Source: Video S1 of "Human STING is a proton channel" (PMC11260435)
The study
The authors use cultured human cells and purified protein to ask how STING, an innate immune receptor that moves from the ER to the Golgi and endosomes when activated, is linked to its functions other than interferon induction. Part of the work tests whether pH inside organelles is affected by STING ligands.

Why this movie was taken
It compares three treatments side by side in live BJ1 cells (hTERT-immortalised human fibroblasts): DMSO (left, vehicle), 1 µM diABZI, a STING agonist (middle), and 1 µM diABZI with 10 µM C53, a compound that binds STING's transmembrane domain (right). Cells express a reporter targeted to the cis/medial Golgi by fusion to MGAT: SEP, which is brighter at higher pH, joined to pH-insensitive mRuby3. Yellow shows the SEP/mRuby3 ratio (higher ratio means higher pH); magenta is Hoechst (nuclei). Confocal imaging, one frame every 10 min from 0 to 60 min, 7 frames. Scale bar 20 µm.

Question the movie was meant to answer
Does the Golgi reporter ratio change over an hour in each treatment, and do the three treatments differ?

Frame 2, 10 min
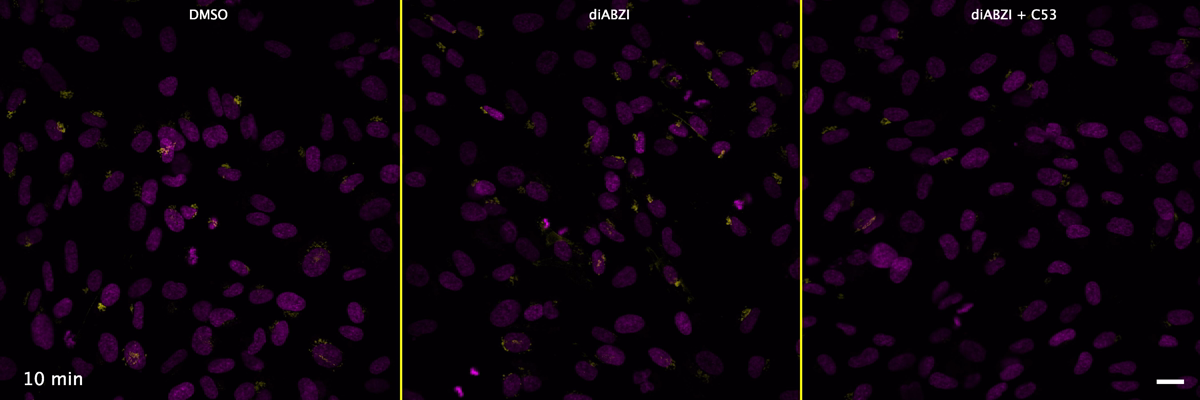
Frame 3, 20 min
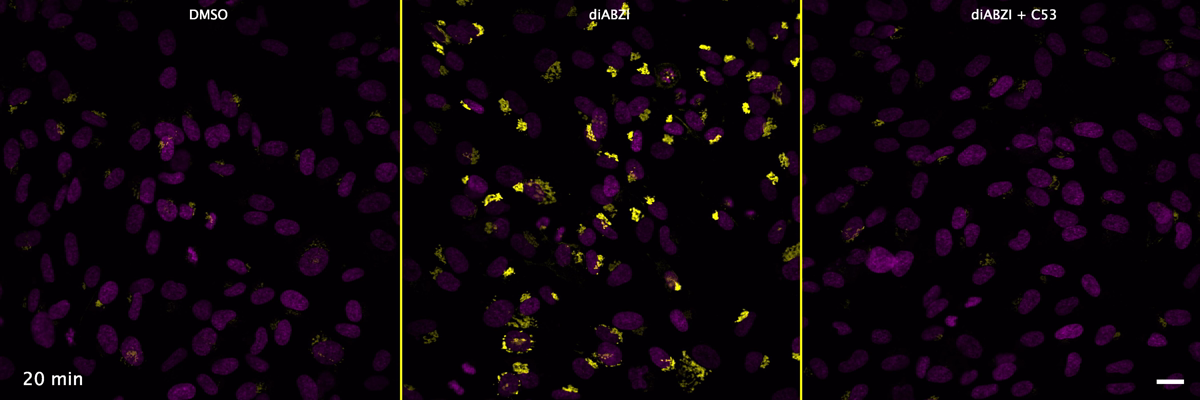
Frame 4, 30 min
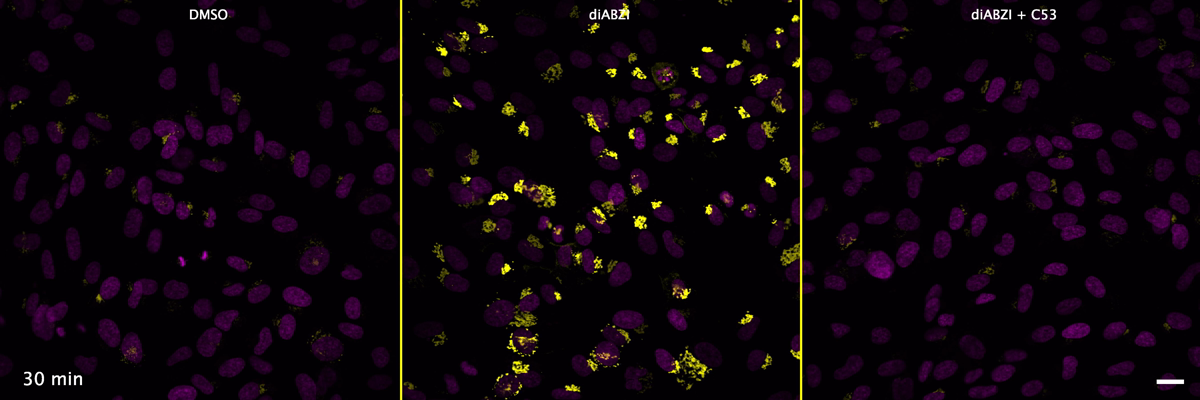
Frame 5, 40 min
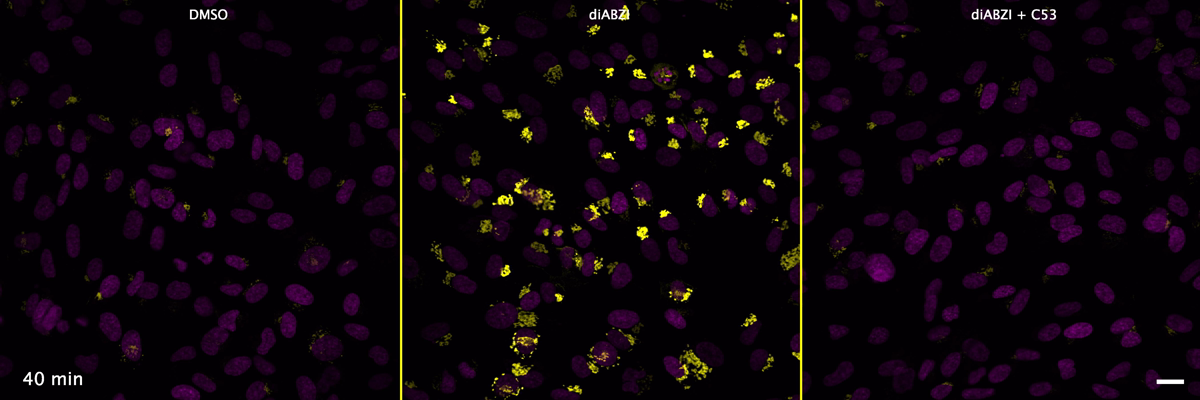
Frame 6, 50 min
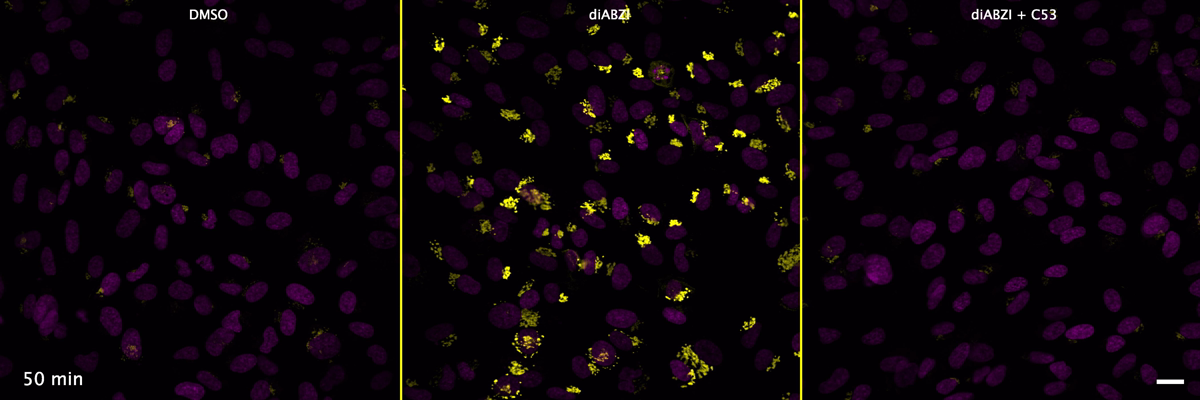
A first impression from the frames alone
A mitotic cell keeps a separate central Golgi pool that de-acidifies much more than its cytoplasmic reporter. Seen: the rounded cell is dim at 10 min, then central spots become strongly bright by 20-30 min while signal through the cytoplasm and edge stays weaker. Known: ER export is reduced in mitosis, and whether Golgi enzymes merge with the ER then has been debated; ER lumen is near neutral. Inference: the low ratio before the response and the later central rise suggest sealed Golgi remnants that were acidic and can still be altered by STING, perhaps STING that arrived before entry or trafficking that bypasses the mitotic pause. Rounding thickens the cell and complicates focus.

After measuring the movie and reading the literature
Odd rounded cell's Golgi de-acidifies on schedule
In one rounded cell with lumpy, stalled chromatin, Golgi spots show the same pH-reporter rise as neighbouring cells after a STING agonist, but the cell is not shown to be in normal division and its faint outer glow cannot be read as pH, so a separate sealed Golgi pool is not demonstrated.

The tests this claim needs cannot be run here: no cell-cycle marker, ER marker, STING channel or separate SEP and mRuby3 images exist for this cell, and no reporter-positive prometaphase control is present in DMSO or C53. The claim rests on 1 cell.

Seen: in the diABZI field a rounded cell with condensed, lumpy chromatin has faint central reporter spots at 0 and 10 min, which brighten sharply at 20 min, while a weaker halo fills the cell body. That part of the first reader's observation is real. The emphasis is not. The rise comes in the same frame as the interphase response, and afterwards the cell sits at the 20th-29th percentile of Golgi objects by 90th percentile and the 37th-45th by maximum. The halo also rises, to a displayed ratio of about 1.7, as the cell's Hoechst signal doubles while neighbouring nuclei fade. I infer that the cell moved into a thin volume of three planes, although chromatin compaction may contribute.

The interpretation needs a mitotic cell and a halo that reports ER pH. From 30 to 60 min the chromatin is a nearly static ring of lumps, whereas a DMSO rosette reaches anaphase in 30 min. Stalled mitosis, a dying cell and a lobed nucleus all remain possible. The halo lies near the display floor, while near-neutral reporter appears bright yellow in the calibration, and fig. S1C shows similar haze with little mRuby3. I infer that it is weighted by background, so the contrast does not establish two pools. Against me, haze elsewhere in the field may also increase after diABZI.

Three ordinary dividing cells with reporter in this field give the nearest comparison. At 20 min 6 of 6 daughters are low (1st-22nd percentile); at 40 min 4 of 6 have reached the 41st-66th, and the third pair is not shown to recover. This fits loss of response until exit, or simply Golgi reassembly. These cells were in late division, so they do not directly test prometaphase, and the other mitotic cells were mostly past metaphase before the response began.

The paper plots only populations and its text searches return nothing on mitosis. The nearest result, PMC7368095, finds no STING activation by cGAMP in arrested prometaphase cells; a true mitotic response would run against it, though proton leak was not measured there. What remains new is one abnormal cell showing a known response. Video S2 has no mitotic cell. Z-stacks of arrested cells with STING, mRuby3 and ER markers would decide.

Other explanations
1. True, delayed prometaphase with Golgi clusters neutralised by STING, which may have arrived before mitotic entry (about 20%). For: chromatin ring, central spots, rounding, surrounding haze, step at 20 min. Against: no progression for at least 30 min; low daughters at 20 min (6 of 6). That count is in late division, so it does not directly test prometaphase.
2. STING delivered during mitosis by a bypass route (about 5%). For: timing only. Against: no STING channel; published arrested cells give no pSTING to cGAMP (PMC7368095), though pSTING is not proton leak.
3. Mostly imaging: focus, z-projection of Golgi over the chromatin or of a neighbour, compression (about 10%). For: Hoechst doubling, drift, three planes 1.25 um apart. Against: a ratio should largely cancel focus, and the step coincides with the field's.

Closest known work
PMC11260435 (source, opened): same Golgi pH rise and C53 block in cell populations; nothing on mitosis.
PMC7368095 (opened): closest on the biology. Nocodazole-arrested prometaphase HaCaT cells given cGAMP show no pSTING or pIRF3, attributed to vesiculated Golgi. Differs in ligand, cell type, drug arrest and blot readout; it neither shows nor excludes proton leak.
PMC9263219 (opened by keyword): review; mitotic intermediate-compartment clusters exchange with the Golgi haze; no organelle pH or STING in the passages read.
PMC10897221 (opened by keyword): STING deacidifies post-Golgi vesicles; C53 given with ligand keeps STING from the Golgi; no mitotic passage returned.
PMC379280 (ER-independent mitotic Golgi haze): tried, not in the open collection.
What is left as new: only that one abnormal rounded cell shows the known response.

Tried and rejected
Central rise larger than interphase: rejected. DMSO and C53 mitotic controls: dark (maximum green 28 or less in 2 DMSO divisions, 14 or less in 1 C53), but they lack visible reporter at every stage, and 1 diABZI anaphase is equally dark, so they are not a valid negative control. Rim as ER-pH readout: rejected as too close to the display floor. First daughter measurement used boxes that could include neighbours; repeated with tight discs, and the second daughter of the third pair leaves its disc from frame 5. My earlier statement that bright signal returns within 10 min of the field is narrowed: 4 of 6 daughters are in the mid range by 40 min, 2 are not shown to be. The automatic bright-Hoechst detector mainly caught text and scale bar and missed this cell, so its empty frames are not used. No duplicated frame or cut was apparent.

